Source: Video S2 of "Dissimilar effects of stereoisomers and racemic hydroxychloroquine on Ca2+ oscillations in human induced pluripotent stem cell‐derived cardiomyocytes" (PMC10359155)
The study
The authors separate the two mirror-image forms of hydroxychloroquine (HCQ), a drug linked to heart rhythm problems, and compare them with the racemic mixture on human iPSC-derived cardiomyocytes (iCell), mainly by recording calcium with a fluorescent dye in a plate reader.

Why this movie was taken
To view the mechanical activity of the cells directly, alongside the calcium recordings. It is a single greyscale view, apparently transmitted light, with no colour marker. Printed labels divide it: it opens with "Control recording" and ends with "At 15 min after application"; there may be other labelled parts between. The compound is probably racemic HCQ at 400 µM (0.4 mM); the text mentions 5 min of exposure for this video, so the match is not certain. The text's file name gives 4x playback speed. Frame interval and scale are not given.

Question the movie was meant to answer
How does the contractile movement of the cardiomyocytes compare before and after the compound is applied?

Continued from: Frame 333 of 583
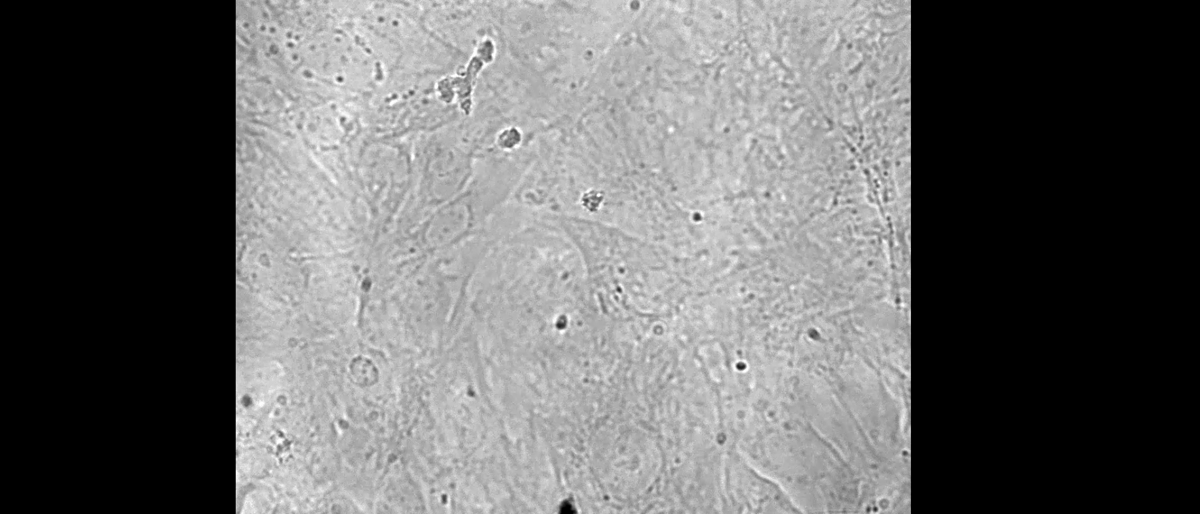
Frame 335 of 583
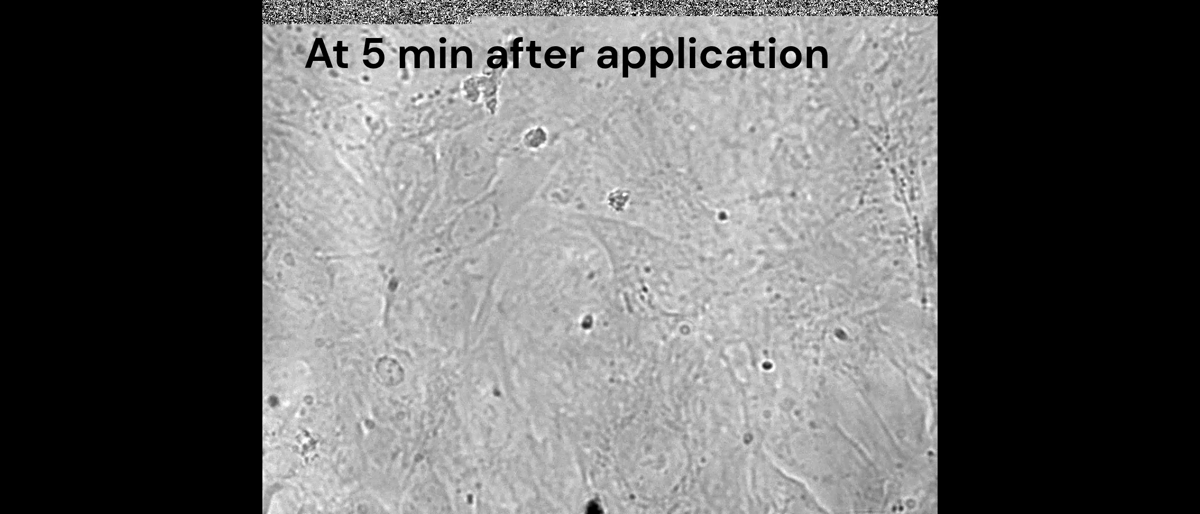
The label now reads 5 min in HCQ, but the sheet shown is again the untreated one at the opening of the control recording. The cells are in a contracted shape, the noise band along the top is identical to that of frame 1, and the dark smudge beside the granule row, also present then, has come back. The whole image window jumps at the cut, so the field-wide shift is not contraction.

The matching positions of nuclei, granular cluster and dark body therefore say nothing about four more minutes in the drug; they match because the recording is the same. The contracted shape is one phase of an ordinary beat, not contracture from calcium overload. How the cells behave at 5 min cannot be judged from this image.

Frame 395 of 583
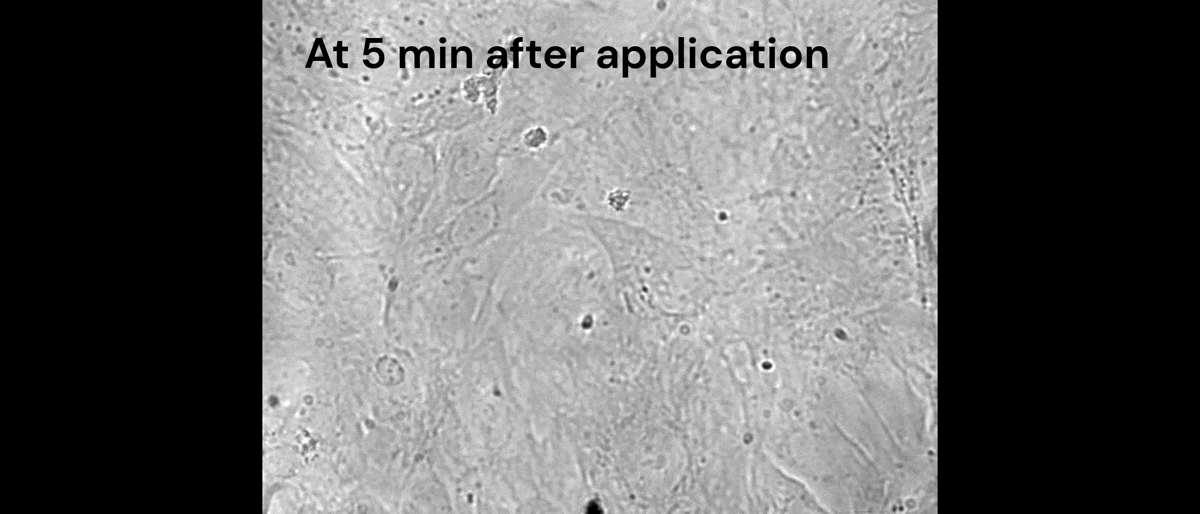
The sheet seems motionless at the 5 min label because only two camera images are shown. The first is held until frame 394, the second arrives at frame 395, and both match the opening of the control recording. The cells are contracted, close to full shortening, not at relaxed length: the curved border has the rounder outline of shortened cells. The second image shows at most a few per cent less shortening, a small step early in relaxation.

This stillness therefore gives no sign that HCQ has slowed, weakened or stopped beating by 5 min, and equally none that beating continues. At this dose HCQ could plausibly block enough pacemaker, sodium or calcium current to stop the sheet, but that remains a guess. Borders stay smooth because nothing new is being recorded.

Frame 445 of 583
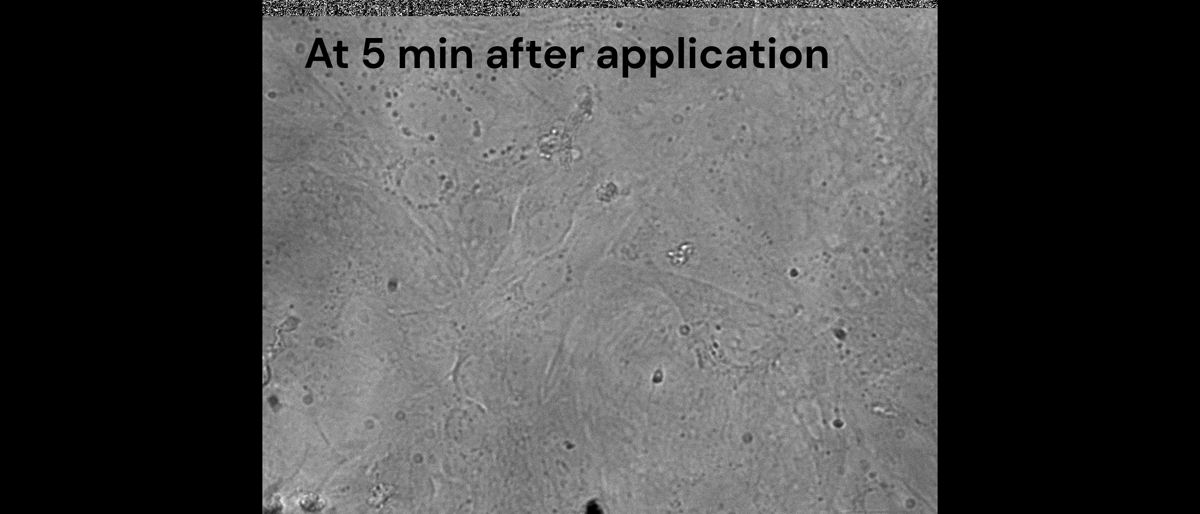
The sheet appears in a truly new recording at frame 444, still under the 5 min label; until then the same contracted image had been held. This is the first view that can report on treated cells, though its true exposure time is uncertain. The same cells can be recognised, shifted together as a moved dish would carry them, while the dark bodies already placed outside the cell layer have not moved. Their shape lies closer to the relaxed than to the contracted phase of the control beat. Spread borders argue against contracture or detachment, and two such frames cannot distinguish arrest from a pause.

In the upper-left cells, dark granules stand out in rings around pale, probably nuclear areas. HCQ is known to become protonated and trapped in acidic lysosomes, which then swell with water, so enlarging perinuclear lysosomes are possible. However, many granules of the upper ring can be matched one by one with the untreated cells, and fine detail is sharper everywhere, so focus probably explains most of the difference. The granular cluster has loosened and shifted less than its neighbours, perhaps because it is weakly attached.

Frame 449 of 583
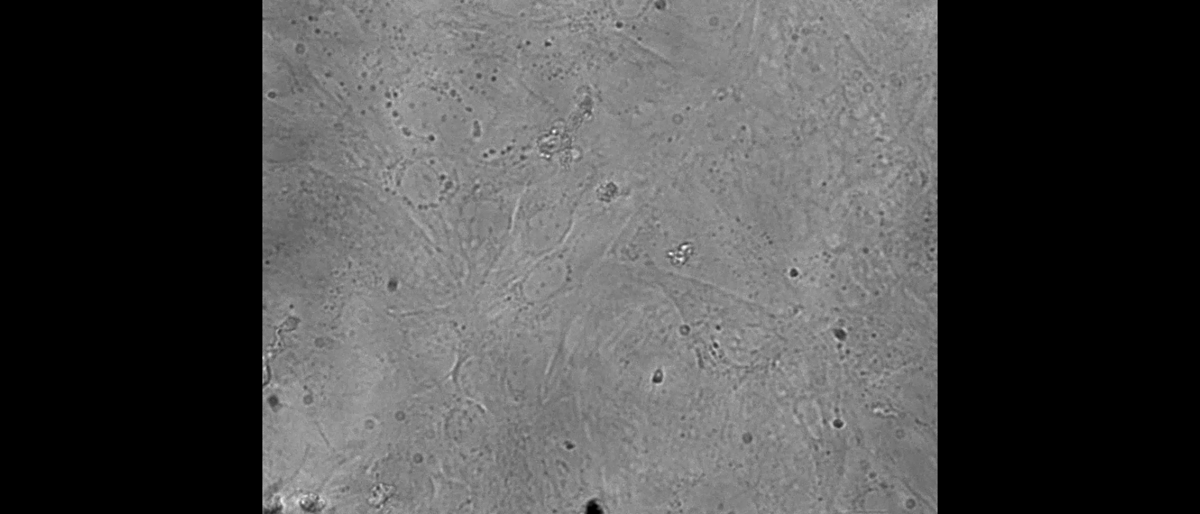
The sheet makes no identifiable beat over these few frames, and its cells hold one length as the 5 min label disappears. The granular cluster, the compact bodies to its right, the oval nucleus and the curved central edge keep their spacing, so no patch is visibly pulling on its neighbours. This fits silenced cells or an ordinary pause, and the interval is too brief to tell them apart.

The uncovered upper-left cells are still spread, with dark granules scattered beyond the ring around the pale, probably nuclear area. The rings stay in place throughout, so they are real structures rather than image noise. Their perinuclear position suits lysosomes, where HCQ would accumulate, but lipid droplets would look similar, and the granules do not visibly grow or multiply here. Drug-driven swelling therefore remains a guess. Nuclear outlines and folds become slightly clearer without moving, probably from image processing rather than a change in cell thickness.

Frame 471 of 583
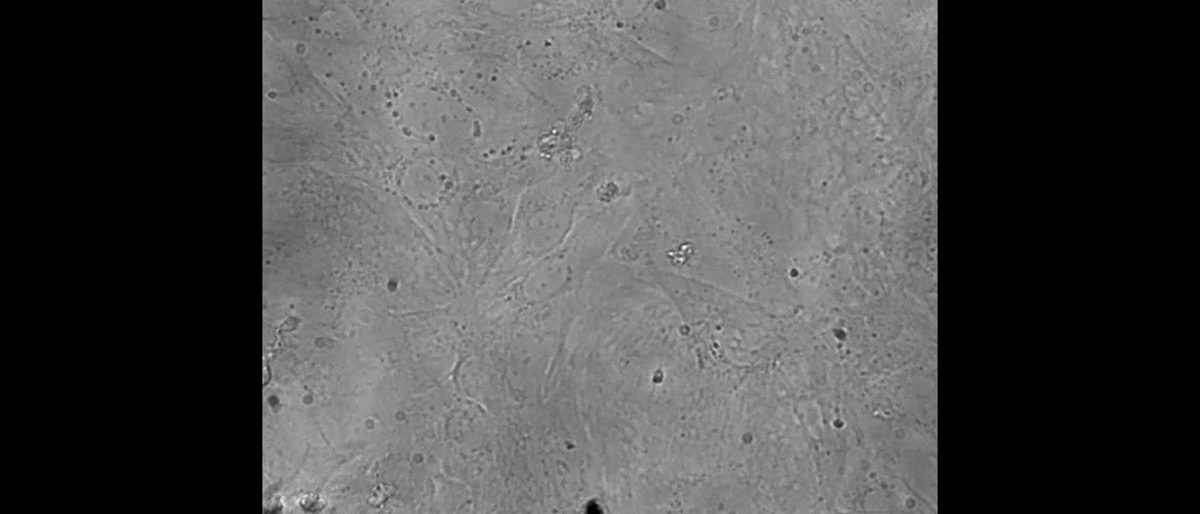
The sheet stays at one length throughout, with no identifiable beat, which is the first real evidence that contraction is suppressed in HCQ. This stretch lasts about one control beat interval, and its camera images change about as often as in control, so a sheet still beating at the control rate would have contracted about once here. Instead the granular cluster, the compact bodies, the granule row and the curved border keep their spacing, and local movement stays below a fifth of that in a control beat. One missed interval could still be a long pause.

Channel block that stops action potentials would probably produce this, as would calcium entry too small to trigger release from the sarcoplasmic reticulum. Motion alone cannot separate them; the study's calcium recordings could. Sustained shortening is less likely, because the cells remain spread in a shape close to their relaxed one. The perinuclear granules neither grow nor move, so lysosomal swelling gains no support.

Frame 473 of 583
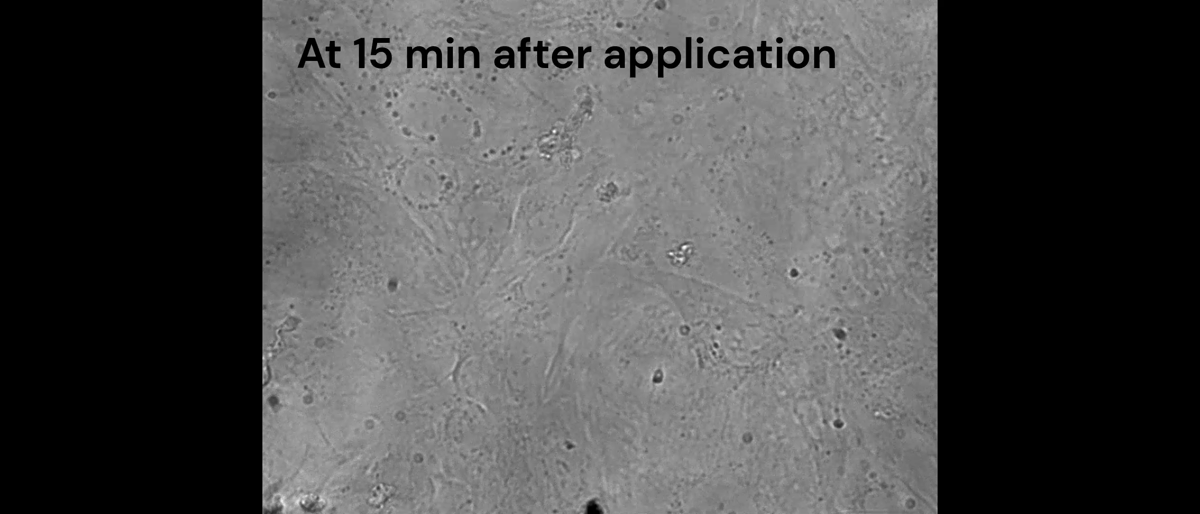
The sheet now carries the 15 min label but makes no identifiable beat as it appears. The granular cluster, the compact bodies, the nuclei and the curved central edge keep their places, and no whole-field jump marks a new recording. The cells seen since the earlier jump, still under the 5 min label then, were therefore probably already at about 15 min in HCQ. That makes the recent stillness and the perinuclear granule rings evidence about this later time, not about 5 min.

If so, the drug has had about ten more minutes to cross membranes and reach channels from the cytosolic side, so sustained block of firing or of calcium entry becomes more plausible, though these few frames alone would also fit a pause. Lysosomal trapping has had longer too, but with the change of view, swelling remains a guess. The cells stay spread and joined, without contracture or detachment.

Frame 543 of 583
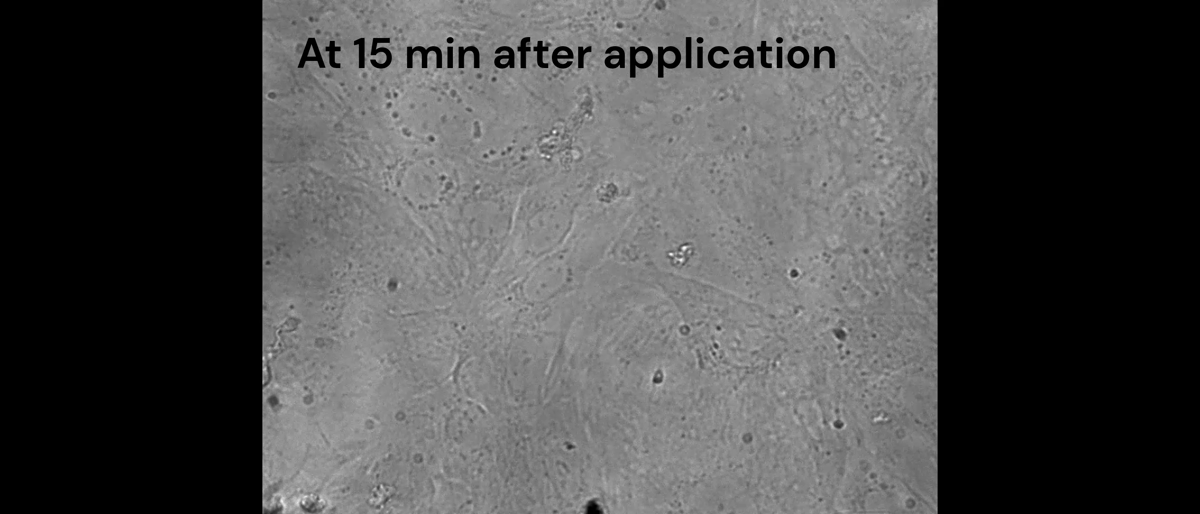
The sheet stays at one length at the 15 min label for about 70 frames, long enough for about three beats at the control rhythm, and makes none. The granular cluster, the compact bodies, the granule row and the curved central border hold their spacing, apart from a slight common drift. This greatly strengthens the case that contraction has been suppressed, since a regular pause no longer explains it. A very slow rhythm, or twitches too weak to move neighbouring cells, is still possible.

Besides direct block of sodium or calcium channels, hERG block could contribute: iPSC-derived cardiomyocytes have almost negligible inward-rectifier potassium current (PMC4315032), so losing hERG current may leave them depolarised with their sodium channels inactivated. Motion cannot test this.

The oval nucleus and the one above it gain clearer outlines partway through and keep them, without moving. Focus or image processing explains this better than a change in the cells. Borders remain spread and unpuckered, and the perinuclear granules neither visibly enlarge nor move, so there is no sign of contracture or progressive lysosomal swelling.

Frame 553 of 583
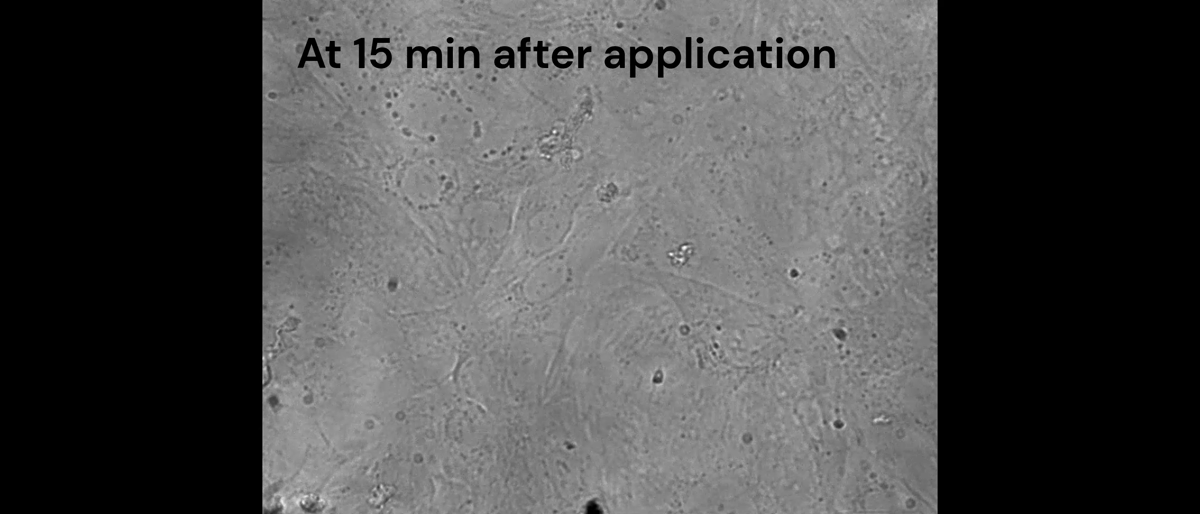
The sheet stays motionless at about 15 min in HCQ, with no identifiable beat. The granular cluster, the two compact bodies to its right, the oval nucleus and the one above it keep their spacing from moment to moment, so no cell is visibly pulling on its neighbours. These views are only one to three frames apart, so a twitch would have little room to hide between them, but the stretch is short and could by itself fall within one pause between beats. Its weight comes from extending the stillness already seen since the change of view.

Suppressed firing, or calcium entry too small to trigger release, remains the likeliest cause. Small calcium transients that produce no visible shortening are also possible, and only the calcium recordings could reveal them. The cells stay spread and joined, so the loss of movement is not accompanied by contracture or detachment; without washout, its reversibility is unknown.

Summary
These human iPSC-derived cardiomyocytes form a flat, joined sheet. In such cells, spontaneous action potentials are known to admit calcium, which releases more from the sarcoplasmic reticulum and drives myosin shortening.

In the control part (frames 1–114) the sheet beats regularly. It starts contracted, and new contractions begin near frames 22, 45, 66, 89 and 111, about 22 frames apart, with equal displacement and nearly one time course across the field.

The parts labelled "Application HCQ 0.4 mM", "1 min" and "5 min" (115–443) show no treated cells that can be recognised as such. They repeat the control recording, down to its random noise band, at progressively slower replay: half speed from 115, about four and a half times slower from 219, and only two images from 335 to 443. Their contractions, long pauses and apparent stillness therefore report replay speed. The 5 min images show contracted cells.

A new recording begins at frame 444, partly under the old 5 min label and probably at about 15 min. The same cells stay near their relaxed shape with no beat to frame 553, about five control beat intervals; the remaining frames are black. HCQ probably suppressed excitation or calcium entry; motion cannot say which.

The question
The movie supports regular beating before HCQ and no detectable contraction at about 15 min, when local movement stayed below a fifth of that in a control beat. It does not show whether beating slowed, weakened or persisted at application, 1 min or 5 min, so the course and moment of arrest are unknown. The repeated parts are probably an error in assembling the file. The paper's other movie contains the same control recording, running on for about twenty contractions.

The late images change about as often as the control images, which makes the comparison fair if the camera rate was the same. Beats per minute cannot be given without a frame interval. One field, refocused and moved, without a vehicle control or washout, cannot prove drug causation or show reversibility. The label gives HCQ and dose, not whether it is racemic.

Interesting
1. The late sheet is still and near its relaxed shape, without visible contracture. In guinea-pig pacemaker cells, 3 µM HCQ already reduces pacemaker, calcium and rapid delayed rectifier currents (PMC4689153), so failed excitation or calcium entry at 400 µM is plausible. Confidence: moderate to high for the stillness, low for mechanism. Test with simultaneous voltage, calcium and motion recording, field stimulation, caffeine-evoked calcium release, a vehicle control and washout.

2. Granules ring pale, probably nuclear areas in the late view. They could be lysosomes swollen by trapped HCQ, but many in the upper ring match granules in the untreated cells one by one, and detail is sharper throughout that region. Confidence: low that the drug enlarged or added any. Test with a lysosomal membrane marker and a lipid dye in one fixed view, with vehicle and bafilomycin controls.

3. A short bright border above the speckled nucleus, already present in untreated cells, shows more branches in the late view. It could be local retraction or loosening of a junction, but the changed focus is the simpler reading. Confidence: low. Test with labelled membranes and N-cadherin, z-stacks and a vehicle control.

